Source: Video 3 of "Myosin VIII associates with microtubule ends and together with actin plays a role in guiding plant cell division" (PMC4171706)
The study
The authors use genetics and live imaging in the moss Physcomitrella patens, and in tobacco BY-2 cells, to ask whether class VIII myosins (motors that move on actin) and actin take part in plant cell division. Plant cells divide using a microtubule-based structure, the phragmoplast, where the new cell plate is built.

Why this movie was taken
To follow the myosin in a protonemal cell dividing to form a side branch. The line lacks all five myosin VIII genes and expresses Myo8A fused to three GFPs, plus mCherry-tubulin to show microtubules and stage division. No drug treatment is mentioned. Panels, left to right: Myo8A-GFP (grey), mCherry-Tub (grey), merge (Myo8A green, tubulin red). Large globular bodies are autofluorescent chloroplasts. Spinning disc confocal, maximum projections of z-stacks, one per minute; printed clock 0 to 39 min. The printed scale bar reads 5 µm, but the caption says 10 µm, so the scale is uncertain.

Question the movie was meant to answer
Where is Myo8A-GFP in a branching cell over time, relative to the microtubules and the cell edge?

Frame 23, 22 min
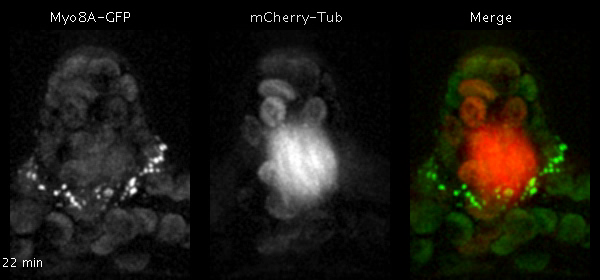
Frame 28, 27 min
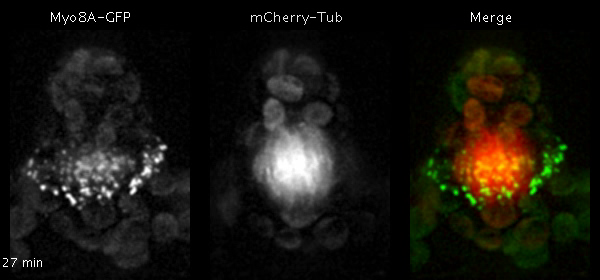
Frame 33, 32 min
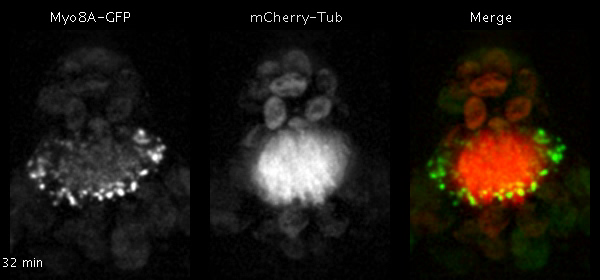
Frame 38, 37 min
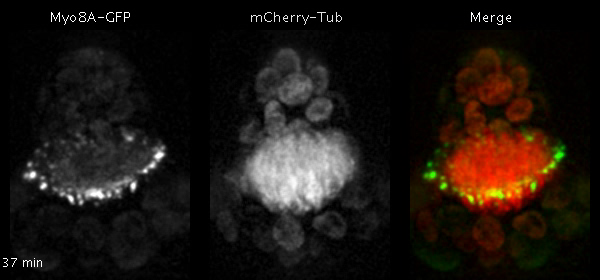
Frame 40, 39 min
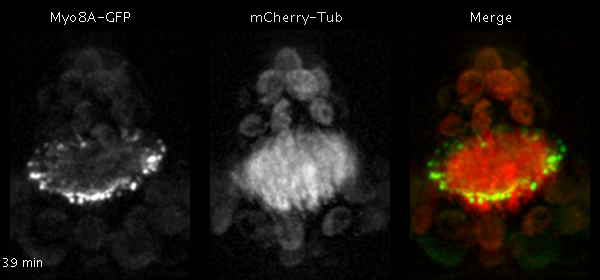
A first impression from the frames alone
The phragmoplast appears to turn into the tilt of the pre-existing Myo8A belt as it expands. Seen: the Myo8A belt is tilted from the first frames, with one flank lying closer to the branch tip than the other, and the flanks largely keep that tilt. The early phragmoplast (26-28 min) lies roughly across the branch axis, whereas by 33-39 min its long axis slopes in the same direction as the belt. The spindle bundles lean off the branch axis at about 22 min, roughly toward the belt's normal. Inference: the belt may set the plane, with late reorientation correcting a residual error. The notes describe widening and spindle tilt but not this alignment. Lopsided edge growth alone, or a midzone already tilted at 25 min, could look similar.

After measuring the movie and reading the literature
Apparent late turning of dividing structure is shape change
In the one branching moss cell filmed, the division machinery already has about its final tilt when the spindle forms, and it seems to turn later mainly because its outline changes from tall, to round, to wide.

Tests that would settle this could not be run: 3D stacks, more branching cells, and branching cells lacking myosin VIII or actin are not in the movies I opened. What follows is one branching cell in 2D projections.

A plant cell must build its new wall at a chosen place. In a branching moss cell, myosin VIII collects in a cortical belt at the branch neck before mitosis, and the phragmoplast grows out to meet it. The first reader thought the phragmoplast begins square to the branch and then turns into the belt's tilt.

The static parts hold. The belt is tilted from the start, about 7 degrees and later about 9. The late phragmoplast slopes the same way, 8-14 degrees.

The turn is not supported in 1 of 1 cells. The normal to the microtubule bundles is 12.2 +/- 1.1 degrees at 19-28 minutes and 13.0 +/- 2.2 at 33-39 minutes; the change is 0.9 degrees, interval -4.5 to 6.2. Neither it nor its difference from the belt has a trend. The measure recovers imposed rotations, and the same trend test finds turning in Video 7 and in the latrunculin cell of Video 8.

The impression has a simple source. Near 27 minutes the array passes from tall to wide and is almost round, so its long axis means little. A fixed 11 degree ellipse changing only its proportions reproduces the outline drift (r 0.89).

Several results sit less well with this. The outline slope does drift from about -4 to +7.6 degrees. The fixed-tilt model fits well after 27 minutes but poorly before, where chloroplasts touch the outline. The Myo8A midzone reads 2-7 degrees in one window and -0.6 to 17 in another, so it is inconclusive. A bundle turn below about 6 degrees remains possible.

The cause of the tilt is untested. The branch midline leans 3-6 degrees the same way, and the paper says the spindle lies along the emerging cell, so belt and branch predict nearly the same plane.

In 4 of 4 other moss cells, tilt does change during expansion: Video 7, both cells of Video 8, and the myosin VIII null of Video 10, whose plate goes from about 6 to 29 degrees. In those single cells such change needed neither myosin VIII (Video 10) nor, under latrunculin, intact actin (Video 8).

The source paper reports the belt and proposes guidance, but I found no tilt time course. My searches found none in moss, from titles and openings only. The late turn is best read as a shape artefact.

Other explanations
1. Real turn of the array into the belt (about 12%). For: outline slope and long axis change; box-window midzone is lower than the belt; 4 of 4 other moss cells show tilt change. Against: 0 of 1 branching cells shows a bundle trend; a turn over about 6 deg is excluded for bundles, smaller ones are not.
2. Lopsided edge growth (about 5%). For: from 26 to 39 min the left edge moves 19 px and the right 27 px. Against: unequal growth alone does not explain the sign change around the round stage.
3. Drift or rotation of the whole branch (about 3%). Against: belt tilt and branch lean are steady.
4. Belt sets the plane earlier, at spindle orientation: compatible with the main explanation and untested. For: belt tilt precedes the spindle. Against: branch geometry predicts nearly the same angle; no perturbation.

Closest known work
PMC4171706 (opened, the source; the only paper opened successfully): same cell, belt and guidance proposal; it lacks a tilt time course. What is left as new is only a negative measurement in one cell: the bundles do not turn detectably. PMC11234383 (search opening only): maize TAN1 recruited to the cortex by the phragmoplast without the preprophase band; related site, different protein and organism. PMC12516131 (search opening only): POK1/POK2 kinesins align the phragmoplast with a cortical site; same concept, different motor. PMC10118269: tried, not available.

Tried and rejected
Tubulin long axis as tilt: undefined near 27 min. Line-projection bundle angle: too noisy. Midzone GFP angle: a circular window follows imposed rotations, but values change with window size and frame, so no conclusion is drawn; ridge fits after 28 min are contaminated by the ring's front arc. First V10 run had wrong time labels and is superseded by; V10 frames after 541 not used because segmentation jumps between halves. V8 latrunculin GFP angle before 12 min not used (chloroplasts).

